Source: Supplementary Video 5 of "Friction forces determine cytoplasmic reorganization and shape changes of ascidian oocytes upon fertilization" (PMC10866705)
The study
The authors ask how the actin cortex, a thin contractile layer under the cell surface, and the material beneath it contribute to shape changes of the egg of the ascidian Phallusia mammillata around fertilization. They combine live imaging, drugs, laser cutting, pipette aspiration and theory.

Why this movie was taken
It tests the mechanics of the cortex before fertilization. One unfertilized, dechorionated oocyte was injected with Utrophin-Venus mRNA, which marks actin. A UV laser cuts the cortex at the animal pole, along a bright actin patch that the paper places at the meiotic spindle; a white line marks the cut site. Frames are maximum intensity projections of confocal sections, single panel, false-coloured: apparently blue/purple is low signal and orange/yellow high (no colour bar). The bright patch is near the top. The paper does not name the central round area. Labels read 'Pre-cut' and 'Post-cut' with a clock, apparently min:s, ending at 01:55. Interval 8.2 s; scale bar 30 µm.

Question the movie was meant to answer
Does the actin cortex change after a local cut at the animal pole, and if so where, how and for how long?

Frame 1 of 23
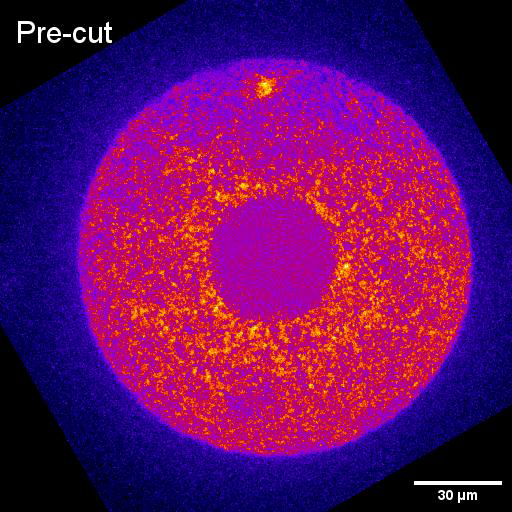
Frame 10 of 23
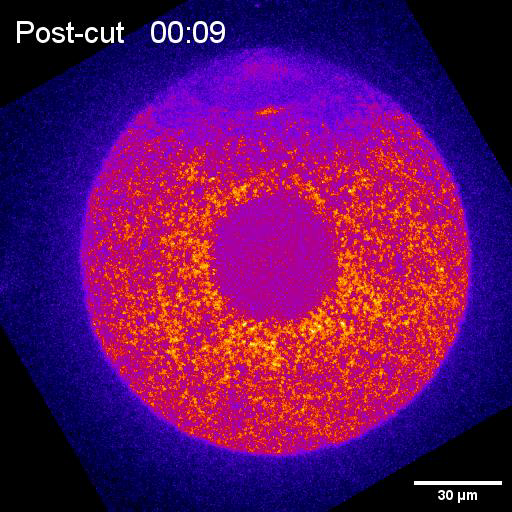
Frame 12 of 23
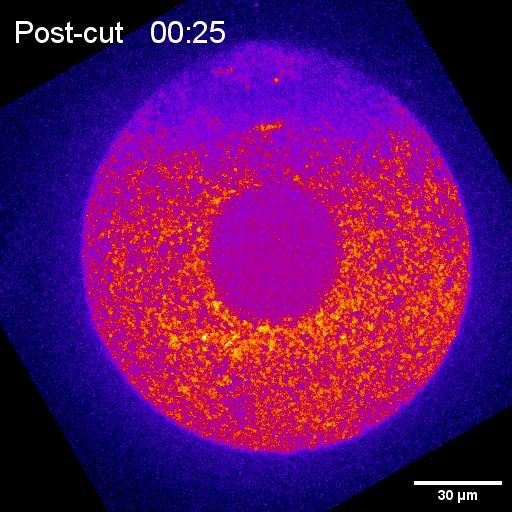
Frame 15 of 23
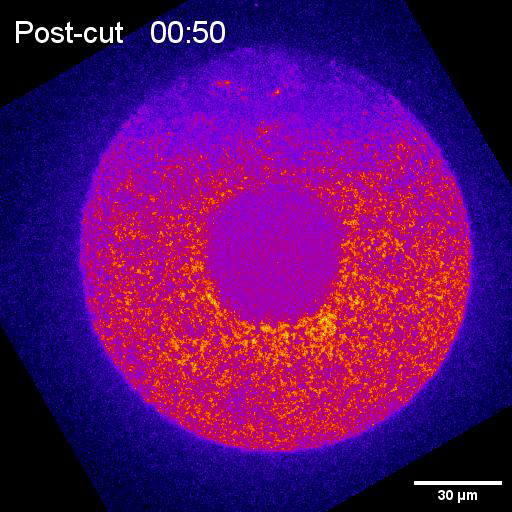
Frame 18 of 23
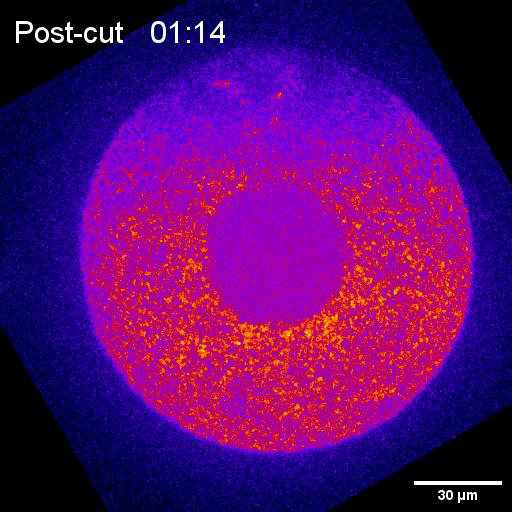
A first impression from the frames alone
The strip shortens strongly but does not become visibly denser. Seen in the frames: the streak moves about 13 µm vegetally by 25 s, while meshwork about 15-20 µm farther vegetally shifts only 1-2 µm. The strip between them therefore loses a large fraction of its length. A conserved sheet should concentrate its actin, yet this strip dims by about 13% between 9 and 25 s and looks no denser than before the cut. Inference: actin may be lost while the sheet contracts, the streak may slide over or detach from the meshwork, or the sheet may buckle or leave the imaged depth. Simple elastic recoil of a conserved layer does not explain this, so the cortex may disassemble when its tension falls. The pre-cut animal zone was already sparse, which lowers the expected gain.

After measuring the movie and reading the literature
Cut egg cortex shortens without getting clearly denser
In one laser-cut unfertilized sea-squirt egg, the band of surface actin beside the wound seems to shorten to roughly half its length without its projected actin signal rising, but the movie cannot tell actin loss from folding, laser damage or an uncertain band edge.

This rests on one cut in one oocyte. No second cut movie exists, and a summed 3D actin measurement, which the claim needs, cannot be made from it.

An unfertilized egg's cortex is under tension, so a cut should make it spring back. If the retracting sheet keeps its actin and stays flat, the shortened part must become denser. The first reader saw shortening without densening.

The retraction is real. The actin streak travels about 14 um in projection by 25 s, about 22 um along the sphere. Equator and vegetal half shift 1 um or less across the cut, well above noise (3 of 3 regions). The meshwork between streak and central disc shifts about 2 um in sum, but the two steps bracketing the cut barely exceed noise. The strip's lower end is therefore plausible, not secure. From 17 s on, displacement declines smoothly away from the streak, as in one compressed sheet.

The lack of densening holds before versus after the cut. Relative to the disc, strip signal is x0.94 where conservation predicts x1.6-2.3; no-cut controls give x0.99-1.01. None of ten column blocks exceeds x1.04, a simulated conserved strip would be much brighter, and a lower-end error of up to 15 px leaves an expectation of at least x1.27. After the cut alone (9-25 s), the signal rises x1.05-1.08 where x1.3-1.5 is expected, but this gap closes if the lower end moved about 12 px, and blocks vary from 0.88 to 1.24. The reported 13% dimming used a fixed window; following the strip, the signal does not fall.

The cause is untested. Actin may be lost to disassembly of slack cortex, or simply destroyed by the laser: Methods describe three to four lines, not one, and only the fragile post-cut test argues against that. Folding or thickening would be undercounted in maximum projections, and frames around the cut match unusually poorly. Late fading of the upper strip beyond bleaching agrees with loss but could include creep. I give actin loss of any cause 50%, tension-dependent disassembly about 20%.

The paper reports the opening and local flow (Fig. 3a,a', Extended Data Fig. 5a), not the strip's density; its theory note does not treat the cut. The nearest known case is the starfish nuclear actin network, contracting at near-constant density while losing mass. In the fertilization movie, cortex beside the opening also fails to brighten, an analogue only. Fast summed stacks with a membrane marker and filament stabilization would decide.

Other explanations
1. Hidden or mis-measured actin (35%): folding or thickening beyond the confocal depth, misplaced lower boundary, stack motion. FOR: projection only; 3->10 and 10->11 match poorly (r about 0.2-0.3 against 0.65 normally); 8.2 s equals 41 slices at the stated 0.2 s, so planes may come from different recoil times (inference); post-cut test is boundary-sensitive. AGAINST: flat controls; no folds seen.
2. Streak slides or detaches over a sheet that shortens little (15%). FOR: upper strip untrackable across the cut; flank meshwork tracks at 0 to -1 px for 3->10 (weak, z 3.1-5.3). AGAINST: graded motion +3, +2, +1 px in 11->12, but only after 17 s.
3. Laser destruction or bleaching beyond the line (included in actin loss): Methods give 3-4 lines of 15 um, the movie draws one. The frame 2->12 comparison cannot exclude it, and the frame 10->12 comparison is too fragile to do so. The dim zone also extends to both flanks.
4. Bleaching or gain alone: rejected; disc changes 2-4% and is normalised out.
5. Whole-cell conserved contraction: predicts about 20 px equatorial motion (geometry); measured -1 to -2 px. Rejected.

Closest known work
Nearest known, opened: PMC5788506, starfish oocyte nuclear actin network contracts at near-constant density while F-actin mass falls, measured with a utrophin probe. Same: contraction without densification. Differs: 3D nuclear network, minutes, no cut, mass measured. What is left as new: a possible instance in a cortex after a cut, seen once, mass not measured.
PMC10866705 (source, opened): same cut and recoil; strip density not analysed.
PMC5757993, PMC5371431 (abstracts only), PMC7125192 (abstract only): turnover model; C. elegans nano-ablation; mouse oocyte tension. None describes strip density in its abstract.
Other searches gave no direct match.

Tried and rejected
Small-template tracking across the cut: chance-level although it worked on 1->2, 2->3, 11->12. Uniform whole-cell contraction warp: no clear optimum at the predicted displacement; equator measured as still. Cell-circle fits unreliable in several post-cut frames (fit error up to 20 px), so a fixed pre-cut sphere was used. Fixed-window dimming rejected as a measure of material density. Fixed-bound area integrals in a check ignore motion of the lower boundary and were not used. The 10->12 comparison as independent proof was demoted after the boundary test.

